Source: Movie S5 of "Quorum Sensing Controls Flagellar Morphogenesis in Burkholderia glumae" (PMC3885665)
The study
The authors ask how quorum sensing (cell-density signalling) and temperature bear on the flagella and swimming of B. glumae, a rod-shaped bacterium that causes rice panicle blight. They compare the wild-type strain BGR1 with quorum-sensing mutants at 28°C and 37°C.

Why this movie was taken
It is one of a set recording individual cells of each strain, temperature and sampling position. The strain here is BGS2, a tofI mutant that lacks the enzyme making the signal C8-HSL; no signal was added. Cells were grown for 20 h at 28°C on a 0.3% soft agar plate, taken from the inside (I) region, the centre of the motility ring, and observed in LB broth. Single-panel, greyscale phase-contrast view with a 40× objective; there is no fluorescent marker. Clips are described as 30 s long in total; the frame interval is not stated, and about half of the file's frames are duplicates. No clock or scale bar is shown.

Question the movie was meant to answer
How, if at all, do individual cells of this mutant from this region move at 28°C?

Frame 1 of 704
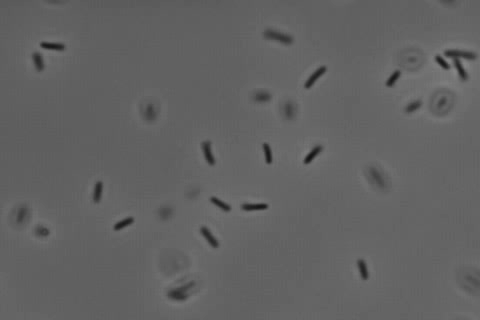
These are single cells of *Burkholderia glumae*, a rod-shaped rice pathogen that swims by rotating flagella, helical filaments driven at their base by ion-powered membrane motors. A tuft at the cell pole normally pushes the rod forward. In wild-type cells, TofI makes C8-HSL, which accumulates with crowding and binds the receptor TofR. Earlier work at 37°C showed that this pathway acts through the regulator QsmR to switch on *flhDC*, the master genes for flagellar assembly. BGS2 lacks TofI and receives no added signal, so the movie asks whether cells from the crowded ring centre can still move at 28°C, and whether they travel, turn in place or only drift.

The population is mostly separate rods, some gently curved, with a few close together near the upper corners. Sharp, dark cells lie in the focal plane, while hazy or ringed ones lie above or below it or are tilted, so the cells occupy a fluid layer with depth. The longer rods are probably nearing division. Phase contrast does not resolve flagella here, and one frame cannot separate swimming from Brownian motion; sustained displacement or rotation faster than diffusion would be the evidence for working motors.

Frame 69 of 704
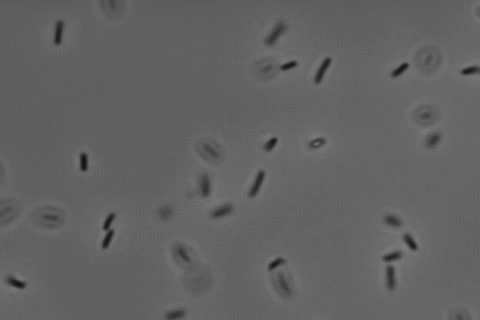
Some of these mutants are swimming, so at least part of the population has working flagellar motors despite making no C8-HSL. If the file spans 30 s, this interval is about 3 s. One cell entered from the right and ran almost straight down and leftward for roughly thirteen body lengths, about six per second, ending beside an out-of-focus cell at lower centre. Another rose from the lower edge and curved rightward over a similar path, while the lower cell of the upper-left pair travelled more slowly, mostly along its long axis. Such persistent paths far exceed Brownian motion, and their differing directions beside nearly fixed neighbours rule out bulk flow.

Other cells, including the upper-left cell's partner, stay near their starting places, turning and tipping irregularly, as thermal rotation alone could produce. They may lack flagella, have idle motors or be low on energy after 20 h in the ring centre. The swimmers suggest that, at 28°C, *flhDC* expression does not strictly require the signal, though the movie cannot show gene activity.

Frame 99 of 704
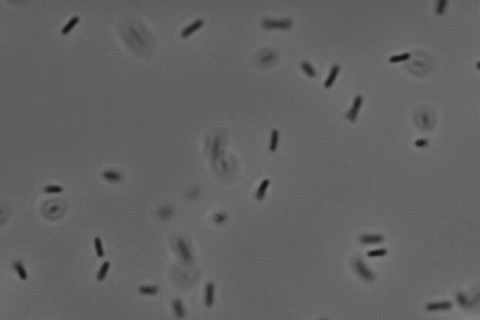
Swimming continues, and this mutant's cells differ widely in how far they go. The straight runner from the last interval passes the out-of-focus cell and continues leftward for about six or seven body lengths. The out-of-focus cell leaves it in the opposite direction, covering four to five lengths as far as the pair of neighbours to its right, while its long axis swings back and forth at a fairly regular beat, about three times a second if the file spans 30 s. Persistent travel with a regular swing suggests active propulsion with body wobble: in other flagellated bacteria, a bundle that pushes the body off axis makes it wobble as it swims [PMC6126814]. Few flagella or a loose bundle could misalign the push; motor reversals are less likely, since the cell does not turn back.

Slower cells also enter from the left and upper edges on steady courses, and the bright, ringed cell right of centre tips into focus as a dark rod, then moves up along its axis. The touching pair at lower left shifts downward together by over one length, which could be weak propulsion or drift. Other cells mainly turn in place. Without C8-HSL, working motility therefore persists, but unevenly; whether flagellar number or motor energy differs cannot be seen.

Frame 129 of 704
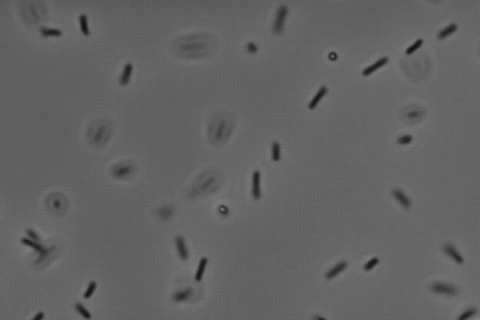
Motility without C8-HSL persists, in the same cells as before. The straight runner holds its course up and leftward through the touching pair, then reaches a few cells near the left edge, covering about five or six body lengths. It is barely deflected, so it probably passes at another depth. The swinging cell keeps going rightward past its neighbours for three to four lengths, still reorienting, so poorly aligned thrust or wobble remains likely. Another cell swims up from the left and blurs as it leaves the focal plane, showing travel in depth, while a new one enters quickly from the right.

The touching pair moves on by about two lengths, bending where the cells meet. Nearby blurred cells stay put, favouring weak propulsion over drift; these may be unseparated daughters. Other cells, including the one at upper left, tip end-on (the small rings) and travel little, as Brownian rotation would allow.

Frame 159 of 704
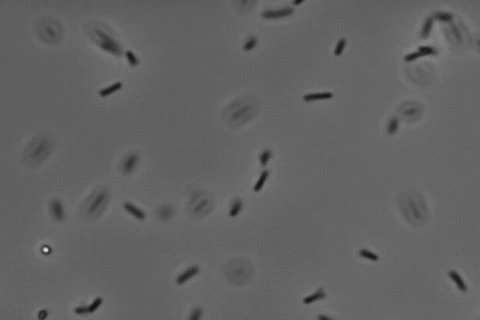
Working motility now shows in a second fast cell, so propulsion without C8-HSL is not confined to the earlier straight runner. The blurred rod right of centre swims up past two slow neighbours and across a longer rod into the upper-right group, covering about eight of its own lengths at a fairly steady pace. That is about six lengths per second if the file spans 30 s. Its neighbours are not swept along, so its own motors probably drive it.

A slower class of cells also makes steady progress. Two lower-left cells travel three to four lengths on diverging courses, one up and right, one up and left, and a lower-right cell blurs as it moves up and left. Weaker thrust from fewer or less energised motors is one guess.

The touching pair stays joined and flexes but gains little ground, weakening my suggestion that it was propelling itself. Two end-on cells tip into rods almost in place, consistent with thermal rotation.

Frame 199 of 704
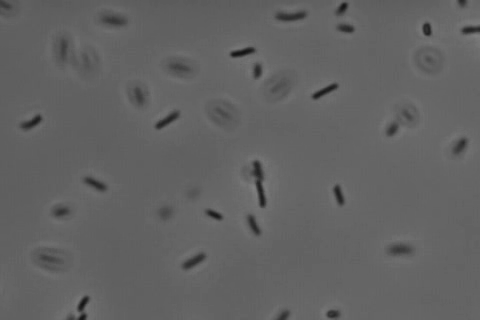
Slow but persistent swimming now dominates, which suggests the cells differ in thrust rather than being simply motile or immotile. One hazy lower-left cell comes into focus and runs up and rightward along its long axis for about five body lengths, roughly three per second if the file spans 30 s, or half the earlier fast cell's pace. Others cover similar distances in different directions: an upper-left cell heads down and right while losing focus, its neighbour goes left, and an out-of-focus cell climbs past three central cells.

Those three cells mainly turn and tip, and the pair at right stays almost fixed, which again argues against bulk flow. The long rod in the upper right also stays put, yet swings about 70° within some 0.3 s and then rocks back and forth roughly twice a second. That is too fast for thermal rotation: in the companion 37°C movie of this mutant, where no cell swims, rods this long almost never turn 30° in that time. No cell passes close by during the first swing, so motors that produce torque without useful thrust are the likelier cause.

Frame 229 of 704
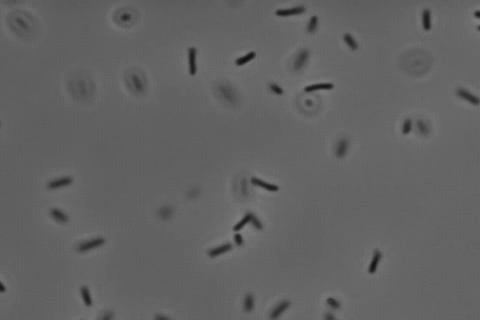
Slow swimming goes on, and some cells again turn faster than they travel. The out-of-focus climber keeps going, up and right for four to five body lengths to the long upper-right rod, while another blurred cell passes it going down about four lengths. Opposed paths side by side are hard to explain by flow. The climber often looks ringed and end-on, so its axis is probably tilted to its path, as wobbling propulsion from misaligned flagella might produce.

Of the three central cells I called mainly turning, the shortest now slides past the longest and travels about two lengths to the third. The two were therefore overlapping neighbours, not an unseparated pair.

The long upper-right rod keeps rocking by tens of degrees, about twice a second if the file spans 30 s, mostly before the climber comes near. A blurred cell near the upper-left edge does something different: almost in place, it turns steadily in one sense through about 300° in a second, then tips end-on. Thermal rotation would wander to and fro, so this directed turning favours motors giving torque but little net thrust, though flagella remain unseen.

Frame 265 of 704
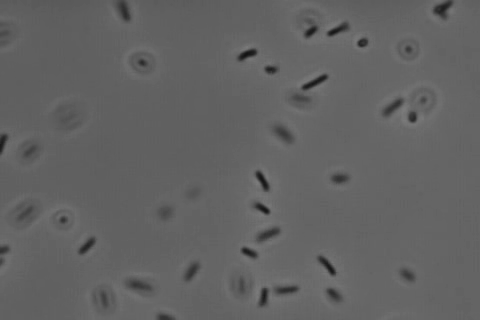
Motors in a third cell now give well-aligned forward thrust, so effective propulsion without C8-HSL recurs across this population. The rod swims up from the lower edge past the central cluster and bends smoothly rightward over about nine body lengths, roughly six per second if the file spans 30 s. It keeps its long axis along the path and slows somewhat late on. A turn with no visible stop or reversal suggests steady rotation of a flagellar bundle; drag from a nearby surface could curve the path.

An out-of-focus cell descends about five lengths straight through the cluster. As it passes, one rod slides free down and left by two to three lengths, while the others shift and pivot but mostly stay. They were therefore overlapping neighbours rather than an aggregate. The climber continues upward, and other slow swimmers advance along different courses. The long upper-right rod keeps rocking in place after the climber has moved on, now with a regular beat of about 1.5 per second, which makes pushing by passing cells an unlikely cause.

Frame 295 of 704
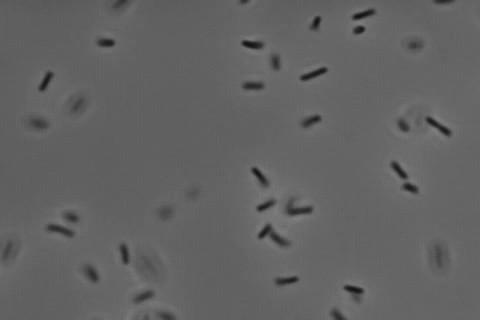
Swimming at intermediate pace now prevails: no tracked cell matches the earlier fast ones, but several make steady headway without C8-HSL. One rod advances up and right from the left edge, and another rises through the central cluster, each by about four body lengths, roughly three per second if the file spans 30 s. A third joins that cluster from the right. Their mostly axial paths suggest aligned thrust.

Another cell entering at lower left gains about three lengths while its axis swings through some 70°, returning to the same tilt about four times a second. Such a regular beat during forward travel is what body wobble from an off-axis flagellar bundle would produce, and random thermal turning would not. The long upper-right rod still rocks in place at its slower beat. Two right-hand swimmers converge, overlap, then move down and right together; chance alignment, hydrodynamic coupling or brief contact could explain this. Two hazy spots left of the cluster never move, so they are probably dirt rather than cells, and the field itself is not drifting.

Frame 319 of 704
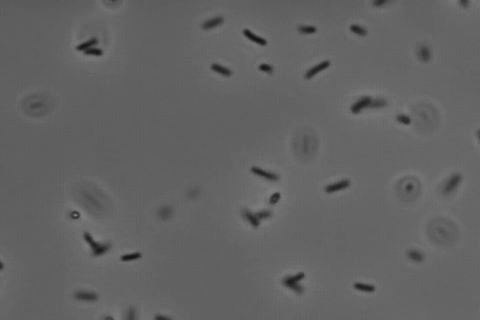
A fourth cell now swims at nearly the early fast pace, again showing well-powered motors without C8-HSL. This blurred cell emerges from beneath the lower-right rod, heads upward, then veers about 90° to the right. It covers four to five body lengths, in about one second if the file spans 30 s. It barely slows during the turn, so a change in bundle direction during continued rotation, or drag from a nearby surface, fits better than a stop-and-tumble.

Intermediate swimmers still make two to three lengths. One from the centre and a long rod from the right travel toward each other and overlap, one blurring, so they may cross at different depths rather than attach. The right-hand pair that had converged now parts: one cell tips end-on and nearly stops while the other swims down and right out of focus. That favours chance alignment or brief contact over lasting coupling. The long upper-right rod still rocks in place, and two other cells tip end-on with little travel.

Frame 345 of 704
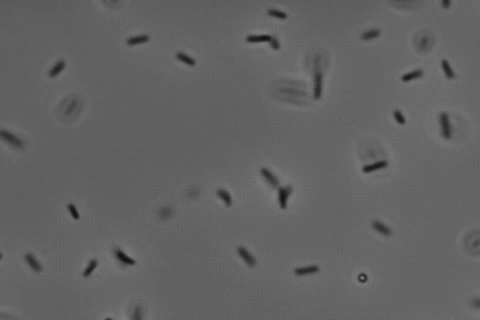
Swimmers without C8-HSL now mostly pass and part, which weakens any idea that cell-to-cell adhesion holds the slow cells back. The two that overlapped right of centre continue past each other, one leftward by three to four body lengths and out of focus, the other up and right by about two, so they crossed at different depths. The upper-left and lower-centre overlaps also come apart, with cells leaving on different courses.

Propulsion also works in depth. A very blurred lower-left cell swims about four lengths up and left, coming into focus in roughly one second if the file spans 30 s. The right-hand cell that I said nearly stopped when it tipped end-on now lies blurred and moves about two lengths up and left, so it may have been swimming along the viewing axis rather than stalling.

The long upper-right rod still swings, by some 70° and partly back, while slipping less than one length. Another blurred cell climbs past it, but the swing begins before they overlap, again favouring its own poorly directed torque.

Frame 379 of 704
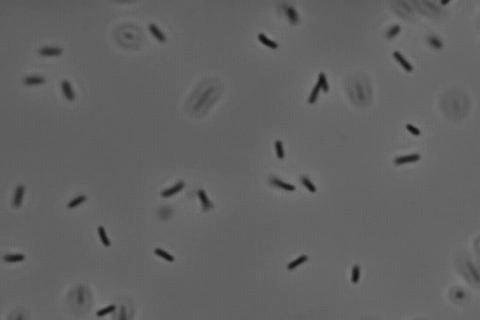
Strong, well-aligned propulsion recurs in a fifth cell without C8-HSL. The lower-right rod turns steeply upward and covers about seven body lengths to reach the long upper-right rod, close to five per second if the file spans 30 s. Its long axis follows the curve and it shows no obvious stop, as continued bundle rotation would allow. Intermediate swimmers make about three lengths: the rod near the right edge and one from lower centre head up and left, while a very blurred cell moves leftward, then bends downward.

Overlapping cells again separate, in the central cluster, at lower left and at upper centre, further weakening adhesion as the brake. Two other cells stand end-on for much of the interval and then tip back into rods almost in place. Their rings stay equally sharp, so they are not travelling in depth; thermal tipping or weak torque is enough.

The long upper-right rod still rocks, but its later swings coincide with the fast cell's approach, so hydrodynamic pushing could contribute here.

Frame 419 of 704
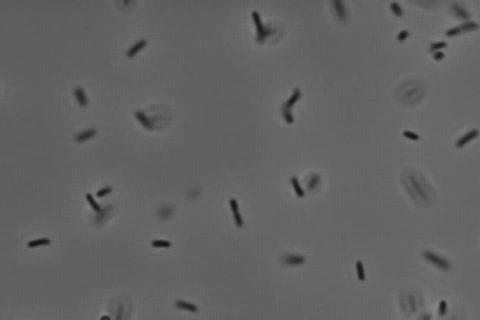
Propulsion at intermediate pace now dominates, and it works throughout the depth of the fluid without C8-HSL. A very blurred cell above the centre swims down about four lengths, coming into focus as a long rod with a slight waist; it is probably nearing division, in which case a predivisional cell can still swim. It passes another rod heading up and left by about four lengths, so flow cannot carry both. A deeper lower-right cell also covers about four lengths along its axis while staying out of focus. These rates are roughly two to three lengths per second if the file spans 30 s.

The fifth fast cell leaves the long upper-right rod and keeps its pace past the upper edge. That rod then stops its regular rocking: it turns only 20-30° over more than a second and instead slides about one of its own lengths down and left, roughly along its axis. A steady axial shift is more than diffusion should give, so its motors may now be delivering weak thrust instead of mainly turning it, although a nudge from the passing cell could have started the move. Several other rods stay near their places, so motility remains uneven.

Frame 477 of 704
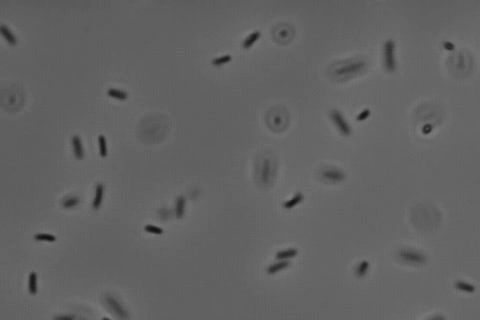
Sustained forward thrust now shows in several cells at once, so intermediate-speed swimming looks common rather than exceptional without C8-HSL. A lower-right rod runs up and left along its axis for seven to eight body lengths, roughly three per second if the file spans 30 s. A deep cell above it climbs about six lengths and comes into focus, while an upper-left rod runs about five down and right. Their straight, axial paths suggest steady, well-aligned propulsion.

At lower left, a blurred cell curves through most of a loop and ends near its start, so small net displacement need not mean idle motors. Off-axis thrust or surface drag could bend its path.

The long upper-right rod, which first rocked in place and then began to slide, keeps moving left and down by nearly three of its own lengths while losing focus. A short rod beside it stays close for about a second and then tips end-on and is left behind. The long rod's sustained travel strengthens the case that its own motors work. Other cells still mainly turn or tip in place.

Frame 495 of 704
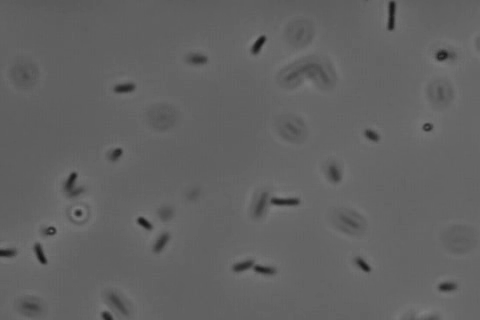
Rapid turning now outweighs travel in several cells, showing that working motors without C8-HSL do not always yield forward progress. The lower-left rod swings from upright to nearly horizontal within about a quarter-second, if the file spans 30 s, then back past upright to tilt the other way, yet advances only about one length. Above it, a rod flips twice from lying flat to end-on and likewise gains about a length. Both probably turn too fast for thermal rotation, which favours torque from poorly aligned flagella or motor reversals; hydrodynamic kicks from close neighbours remain possible for the second.

Aligned thrust persists elsewhere. A blurred lower-right rod swims up and left along its axis for two to three lengths while defocusing further, and a long upper-right rod climbs more than one length into sharp focus. Two deep rods meet as a chevron, and the lower-centre pair pivots from overlapping to end-to-end; the earlier separations favour chance encounters over attachment.

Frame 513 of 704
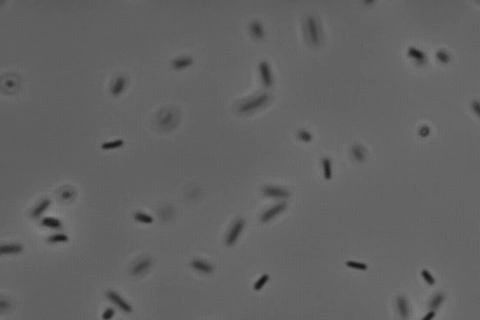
Neighbours keep separating under their own propulsion, so adhesion still does not explain the slow cells. The chevron parts within about 0.8 s, if the file spans 30 s, one cell moving down and left and the other up by about two lengths each. The lower-centre pair also splits, its left cell advancing two lengths while its partner mainly turns. The deep lower-right rod holds its course up and left for about four lengths, roughly five per second, to the central pair: well-aligned thrust without C8-HSL.

The restless lower-left rod goes from upright to flat within about 0.2 s, then end-on and flat again, yet gains only about one length. That supports motor torque poorly converted to travel, although crowded neighbours could push it.

Partway through this interval, distant cells and the fixed dirt spots change sharpness together, so the focal plane moved, and focus changes from here cannot be read as swimming in depth. The spots had stayed about equally sharp until then, so the earlier depth readings stand.

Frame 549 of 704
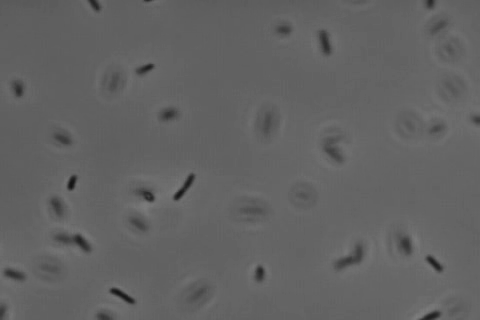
Forward thrust without C8-HSL stays strong in some cells, including a probably predivisional one. A cell entering at lower centre runs up and right for nearly five of its own lengths in about one second, if the file spans 30 s, close to the pace of the earlier fast cells. It ends against a lower-right rod that has merely turned in place; such overlaps have usually proved chance encounters.

The long rod at upper centre leaves its neighbour and swims down and left along its axis for about three of its own lengths. As it sharpens, partly perhaps because the focal plane moved, a slight kink appears midway, suggesting two daughters not yet separated but still pushed as a unit. The upper cell of the central pair runs left more than five lengths, whereas its partner barely moves and blurs, so motility differs even between neighbours.

The lower-left cells diverge: one leaves to the left, while others turn or tip end-on and back with little travel. Most of these turns are slower than the earlier 0.2 s flip, so thermal rotation could explain them.

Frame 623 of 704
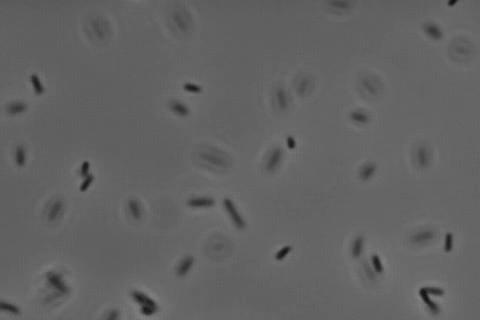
Several cells now hold intermediate-speed runs without C8-HSL, the long rods included. A long rod enters at upper left and swims down and right to the centre, about seven of its own lengths along its axis, roughly two per second if the file spans 30 s. Such steady thrust suggests that great length does not prevent well-aligned propulsion. The kinked, probably predivisional rod continues down and left for about three lengths to a nearly stationary rod; crowding then hides whether it stops.

The contrast between neighbours is clear at left: one small rod swims in from the edge for about four lengths and overlaps another that stays put, turning flat, tipping end-on and righting itself. That turning is slow enough for thermal rotation, so an idle motor or missing flagella would suffice.

The overlapping lower-left pair also separates: the longer cell swims about five lengths rightward, the shorter turns downward, again consistent with a chance encounter. At lower right, two rods meet in a V; whether they attach is not yet clear.

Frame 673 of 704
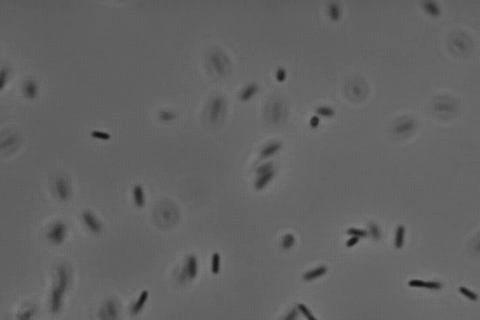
Swimming without C8-HSL continues, and one cell now slows noticeably mid-run. The long rod from the centre keeps going down and right for about four of its own lengths, then drops from two to three lengths per second (if the file spans 30 s) to less than one near the lower edge. It blurs only briefly and is sharp again while still slow, so turning into depth is not enough to explain it; weaker thrust or surface drag is possible. A shorter rod holds about three lengths per second up and right, arriving beside the nearly stationary central rod, which another swimmer also reaches. Whether they part is not yet visible.

At left, the visiting rod departs leftward while its partner tips end-on for perhaps a second and rights itself almost in place, so that meeting was by chance. The lower-right V also comes apart. One arm appears to fold under the other, emerges on the far side and swims away upward by about two lengths, so the two were not attached. The arm left behind is a long rod with a constriction near its middle; it turns from slanting to flat with little net travel. It is probably predivisional, or two daughters still joined, and adhesion between separate cells is not needed to explain the V.

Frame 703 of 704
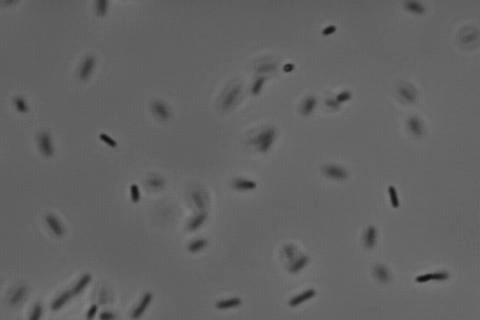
Propulsion without C8-HSL now resolves the encounters left open. At the central rod, one cell swims about three body lengths right and slightly down within roughly 1.3 s (if the file spans 30 s), while another shifts down and left, tips end-on and levels out. Their parting favours chance crossings over attachment. A rod from lower centre runs four to five lengths down and left, briefly forming a T with another cell before both separate, and a rod beside it climbs about three lengths while blurring.

The constricted long rod at lower right stays in one piece and gains only about one short-cell length, while the cell that left it keeps climbing. That fits daughters not yet separated, though polar attachment of two cells is not excluded. A left-hand rod turns about 70° in half a second and most of the way back, almost in place. Thermal rotation would rarely do this, so weak or misdirected motor torque is possible.

By the end, the movie shows that many of these ring-centre mutants swim at 28°C, at very unequal speeds. At least some flagella must therefore be built and powered without the signal; whether weak swimmers differ in flagellar number, alignment or energy remains unseen.

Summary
*Burkholderia glumae* swims when membrane motors rotate flagella. In work at 37°C, C8-HSL bound to TofR acts through QsmR to switch on *flhDC*, the master flagellar genes. BGS2 makes no C8-HSL, yet some of its cells were swimming by frame 69 (about 3 s, if the file spans 30 s). Fast runs of about five to six body lengths per second recurred in different cells around frames 69–129, 159, 265, 319, 379 and 549 (about 3–5, 7, 11, 14, 16 and 23 s). Two to four lengths per second was common, especially at frames 199, 295, 419, 477 and 623. Of 200 in-focus tracks lasting over a second, about 56% typically moved more than one length per second and about a quarter less than half a length. Some swimmers wobbled at a regular beat, and some cells turned faster than thermal rotation allows. Opposed paths among near-stationary neighbours exclude bulk flow. Most overlapping cells parted, including the late V, so adhesion does not explain most slow cells. The focal plane moved from about frame 503 (21 s), so only later focus changes are doubtful as swimming in depth. Flagella and gene activity were never visible.

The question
Many ring-centre BGS2 cells swim at 28°C, mostly along their long axes and on straight or smoothly curved paths, but at very unequal speeds; others mainly reorient. Frames 1–159, 265, 379, 477 and 549 show sustained propulsion. Some cells therefore have working flagella without the cell's own C8-HSL. In the companion 37°C movie of BGS2, by contrast, none of 91 comparable tracks passed one length per second, so the need for the signal appears to depend on temperature. In the wild-type movie from the same region, the median track ran near four lengths per second against about 1.2 here, but from only 24 tracks, so reduced motility in the mutant is suggested, not settled. There is no scale or confirmed frame interval, and tracks are not a count of cells.

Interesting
Neighbours in the same broth differ greatly in travel (frames 199, 549). This could reflect uneven flagellar number or motor energy. The variation is clear, its cause unknown. Tracking cells, then staining their flagella and measuring membrane potential, would separate these, with wild type as control.

Some cells turn rhythmically or in one sense while gaining little ground: the long upper-right rod rocks about 1.5 to 2 times per second (frames 159–321), then slides off along its axis (383–477); an upper-left cell turns about 300° in a second (199–223). Swimmers wobble three to four times per second (69–101, 269–295). An off-axis flagellar bundle would do this. I am fairly sure motors drive it, less sure of the geometry. High-speed imaging of labelled flagella in dilute cells, with motor inhibition, would test it.

Long, probably predivisional rods swim as units (frames 549–623), while a constricted rod barely travels after its neighbour swims off (645–703). Late separation may misalign the daughters' thrust, or its motors may be idle. That it stays in one piece is clear, the explanation speculative. Membrane dye and lineage tracking would show its division stage; flagellar labelling would show each half's thrust.

